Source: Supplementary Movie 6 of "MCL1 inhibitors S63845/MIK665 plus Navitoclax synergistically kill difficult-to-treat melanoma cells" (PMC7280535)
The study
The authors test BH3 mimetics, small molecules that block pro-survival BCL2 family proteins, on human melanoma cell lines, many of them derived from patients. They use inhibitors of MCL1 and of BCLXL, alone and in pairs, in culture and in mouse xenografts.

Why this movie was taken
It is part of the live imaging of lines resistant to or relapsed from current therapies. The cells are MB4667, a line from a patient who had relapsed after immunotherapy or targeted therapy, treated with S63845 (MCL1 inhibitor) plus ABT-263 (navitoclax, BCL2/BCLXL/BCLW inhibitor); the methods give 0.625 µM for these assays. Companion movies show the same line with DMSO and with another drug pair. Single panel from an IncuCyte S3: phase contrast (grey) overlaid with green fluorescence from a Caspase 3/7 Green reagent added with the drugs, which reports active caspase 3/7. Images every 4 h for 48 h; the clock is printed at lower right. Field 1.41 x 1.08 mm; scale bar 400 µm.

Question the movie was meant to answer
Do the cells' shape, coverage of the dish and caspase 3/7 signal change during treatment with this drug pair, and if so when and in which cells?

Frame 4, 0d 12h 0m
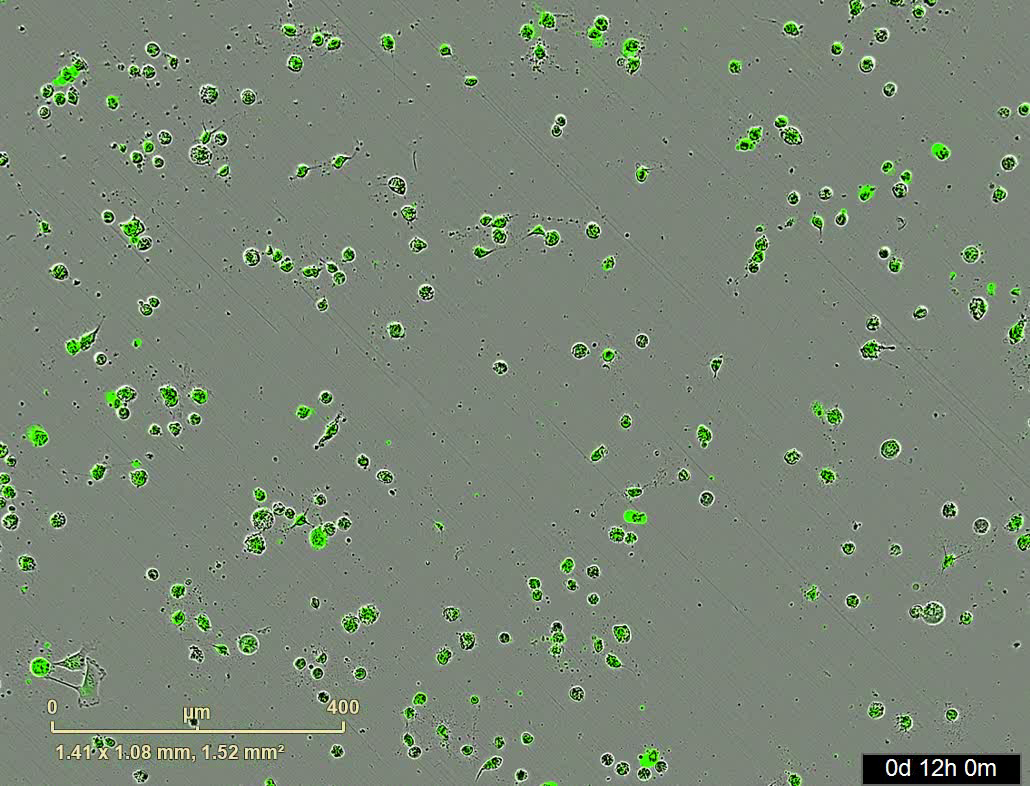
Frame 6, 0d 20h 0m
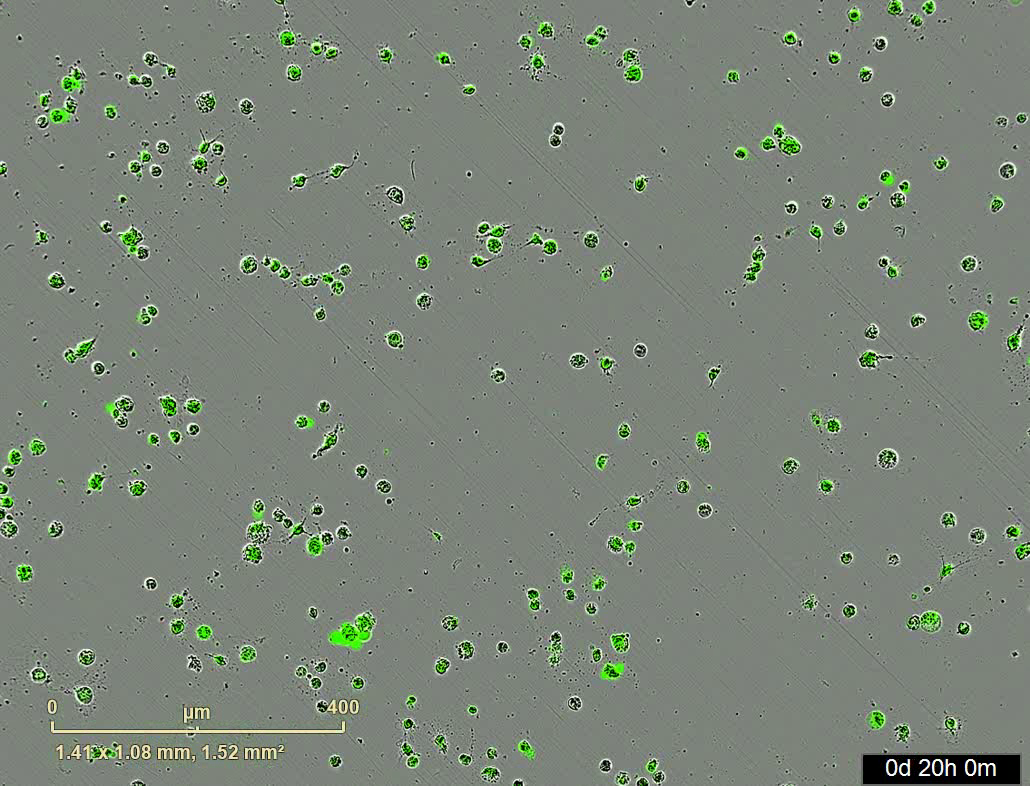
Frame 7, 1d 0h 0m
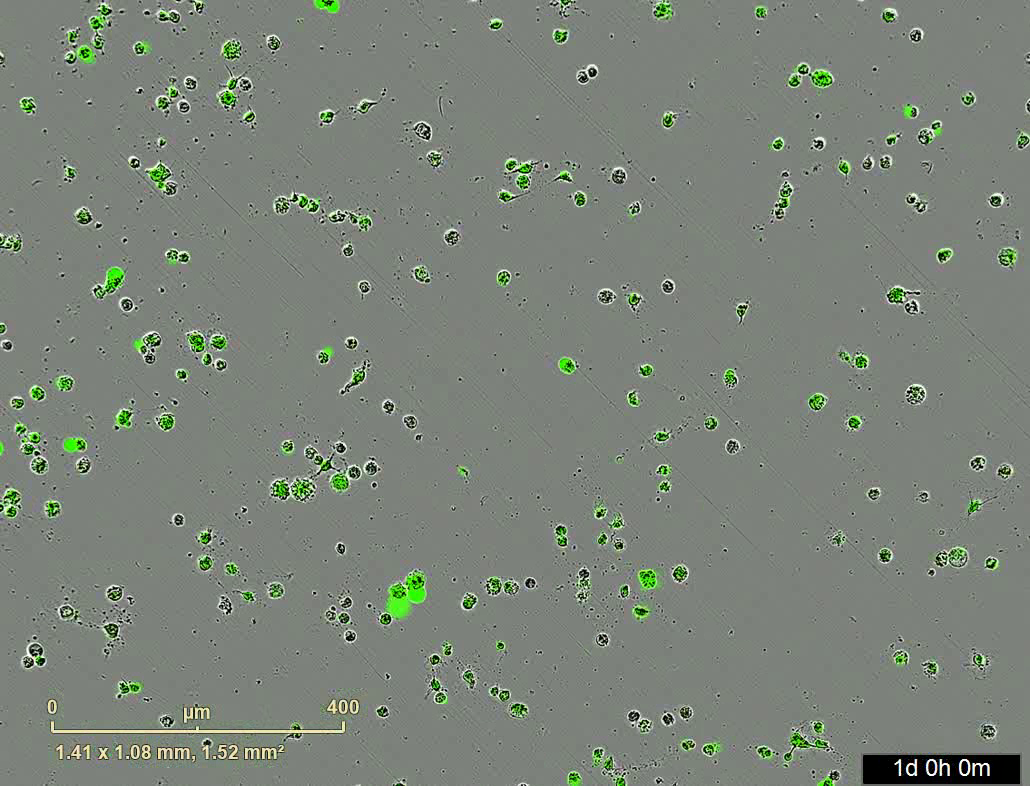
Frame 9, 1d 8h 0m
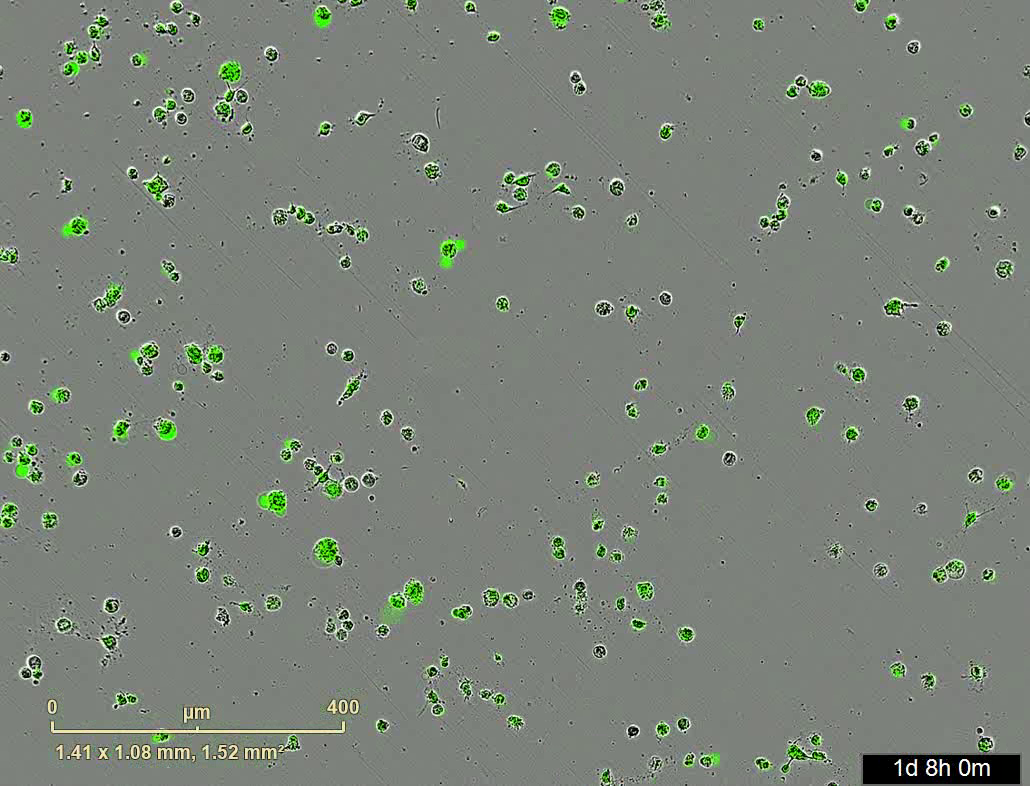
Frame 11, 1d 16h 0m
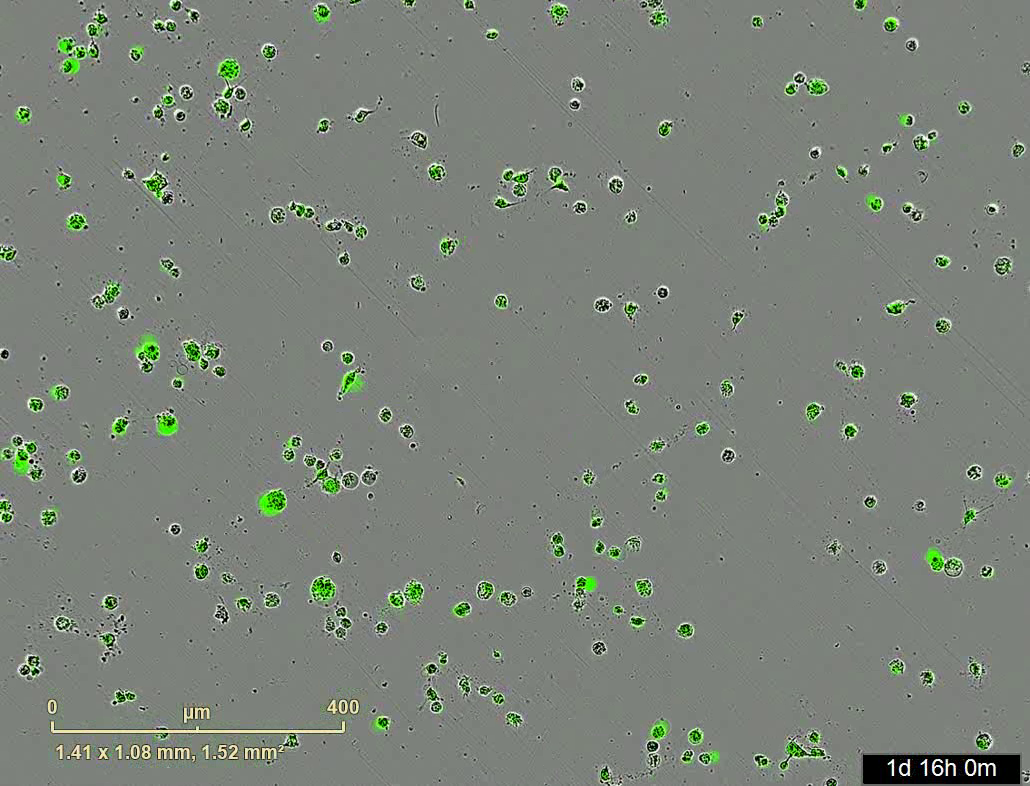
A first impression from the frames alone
Corpses extrude smooth reporter-filled lobes that last from about one frame to half a day, then vanish. Seen: bright, smooth lobes appear beside granular bodies at unrelated times, mostly without a sharp phase edge. The elongated corpse produces one about 28 h after it took its elongated shape, and loses it by 44 h. Other lobes last 12 h or more. Known: reagents of this type generally report by a dye bound to DNA. Inference: if the dye is still on DNA, each lobe may be decondensed chromatin escaping as a gel or held in a thin blister, so DNA release would come long after caspase activation. The background does not anticipate this second, very asynchronous stage, which could matter for inflammatory signalling. Defocus and free dye remain alternatives.

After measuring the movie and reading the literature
Dead melanoma cells put out late green lobes
Hours after drug-killed melanoma cells have rounded up and lit a caspase dye, some corpses, at scattered times, put out a smooth bright green lobe that fades within about 4 to 16 hours, which looks like late membrane failure, although what the lobe contains was not tested.

What is untested comes first: nothing here labels DNA or membrane, and frames are 4 h apart. Cargo and mechanism are inference.

MB4667 cells die almost together; by 4 h nearly all are round, granular and green. The first reader saw smooth lobes appear beside these corpses at scattered later times. That holds. A strict detector found 14 bright lobe tracks (about 13 sites). All 14 touch a corpse, 8 appear on a corpse that was lobe-free one frame earlier, and first detections run from 12 to 40 h without a marked peak. Five of 14 are largely gone a frame later; the left one lasts at least 16 h. At three measured sites green rises several-fold: 4.6-fold in the lower cluster, and 4.5-fold in an elongated corpse 28 h after it took that shape. Clipping makes these folds approximate.

The missing phase edge is partly display: strong green blackens the grey image. Thin rims show in two lobes here. The cluster cloud has no rim and fades in place at steady size, leaving granules.

The other drug movies show lobes too (15, 9 and 8 strict tracks). In SKMEL28, at least 5 of 15 followable tracks leave a thin empty shell after the green goes, so there signal loss can mean emptying. In MB4667 I found no such shell in 29 tracks, so this cannot be carried over. SKMEL28 lobes are also early, 9 of 17 already present at 8 h, so a long delay is not general. Some emptied shells regain weak green, which simple emptying does not predict. DMSO shows one haloed dead body in MB4667 and none in SKMEL28, but has few corpses to test.

The best account is secondary necrosis: corpses that no phagocyte clears lose membrane control late, more reagent enters, and stained material spreads out. DNA is the likely but unproven cargo; free dye in a blister remains open. A defocused neighbour remains possible for short-lived lobes. Plate handling at 24 h is a weak rival, since 2 of 14 strict tracks start then.

The paper uses the movies for caspase activation and cell loss. Figs 3 and 5 plot population curves, and legends mention no lobes. Supplementary Figure 9, which shows this line, could not be opened. Late chromatin expansion in apoptotic tumour cells, caspase-3-driven ballooning and DNA release through swollen membranes are published. What is left is a new setting and scattered timing. A practical caution follows: the brightest pixels of a caspase reagent may mark a later event than caspase activation.

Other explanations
1. Free dye or dye-bound protein inside a blister, not DNA: about 35-40%. For: rimmed lobes exist. Against: the rimless cluster cloud fades over about 12 h at near-constant size; free small dye should disperse fast (established knowledge). Not excluded.
2. Out-of-focus floating body beside a corpse: about 10-15%. For: 5 of 14 tracks are largely gone within one frame and corpses move. Against: 14 of 14 touch a corpse; one S63+A133 lobe stays tethered from 24 to 44 h and turns with its corpse; SKMEL28 shells are in focus. No z-stack.
3. PAD4-type nuclear expulsion: about 15%. Fits delayed chromatin expansion; untested.
4. Plate disturbance: about 10% as contributor. The loose detector peaked at 24 h (8 of 46), when the image jumps 64 px, but only 2 of 14 strict tracks begin then.
5. Display artefact: under 5% for existence; it does explain part of the missing phase detail.
6. Bleaching as the cause of fading: under 10%. The left lobe stays bright for 16 h and corpse bodies remain green; no dye-free bleaching control.

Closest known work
Nearest: PMC10042736 (passages opened): H2B-GFP time-lapse of apoptotic tumour cells; condensation and fragmentation, then chromatin expansion and nuclear expulsion, PAD4- and calcium-dependent. Same: late expansion beside an apoptotic cell. Differs: real chromatin label, other lines and triggers (Raptinal, ionophore, staurosporine).
PMC5216131 (passages opened): caspase-3-cleaved DFNA5/GSDME turns blebbing into ballooning secondary necrosis. Same: balloon after caspase. Differs: macrophages and 293T; no reporter-filled lobe in passages read.
PMC4649531 (passages opened): caspase-dependent HeLa death with swelling, SYTOX-positive DNA release and slow contraction of swollen membranes; DNase I reduced release. Differs: other triggers, early stage.
PMC12401683 (passages opened): ABT-737+S63845 in macrophages; NINJ1 controls rupture of apoptotic bodies.
PMC10970841 (passages opened): MCL1 plus BCL2/BCLXL/BCLW inhibitors in melanoma; death by flow cytometry; no lobes in passages.
PMC12317086 (searched inside, no match). PMC12697764, PMC10657445, PMC5630647: openings only.
Left as new: only the setting (melanoma, this drug pair, caspase 3/7 reagent) and the scattered 12-40 h timing.

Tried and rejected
- Loose lobe counting as a rate: it called 48 regions at 4 h in MB4667 DMSO, mostly diffuse green live cells by position and look. Lifetimes from it were mostly single frames after missed links, so not used.
- Strict detector: misses faint lobes, so counts are minima; in SKMEL28 some tracks are whole swollen cells rather than side lobes.
- Automatic rim score: failed its control; 2 of 12 random sites scored 16.8 and 29.9, as high as balloons. Rims and shells are judged by eye, by one unblinded observer.
- Lobe direction within a frame: looked varied, not measured.
- My earlier general balloon claim: narrowed, because no emptied shell was found in 29 MB4667 tracks.

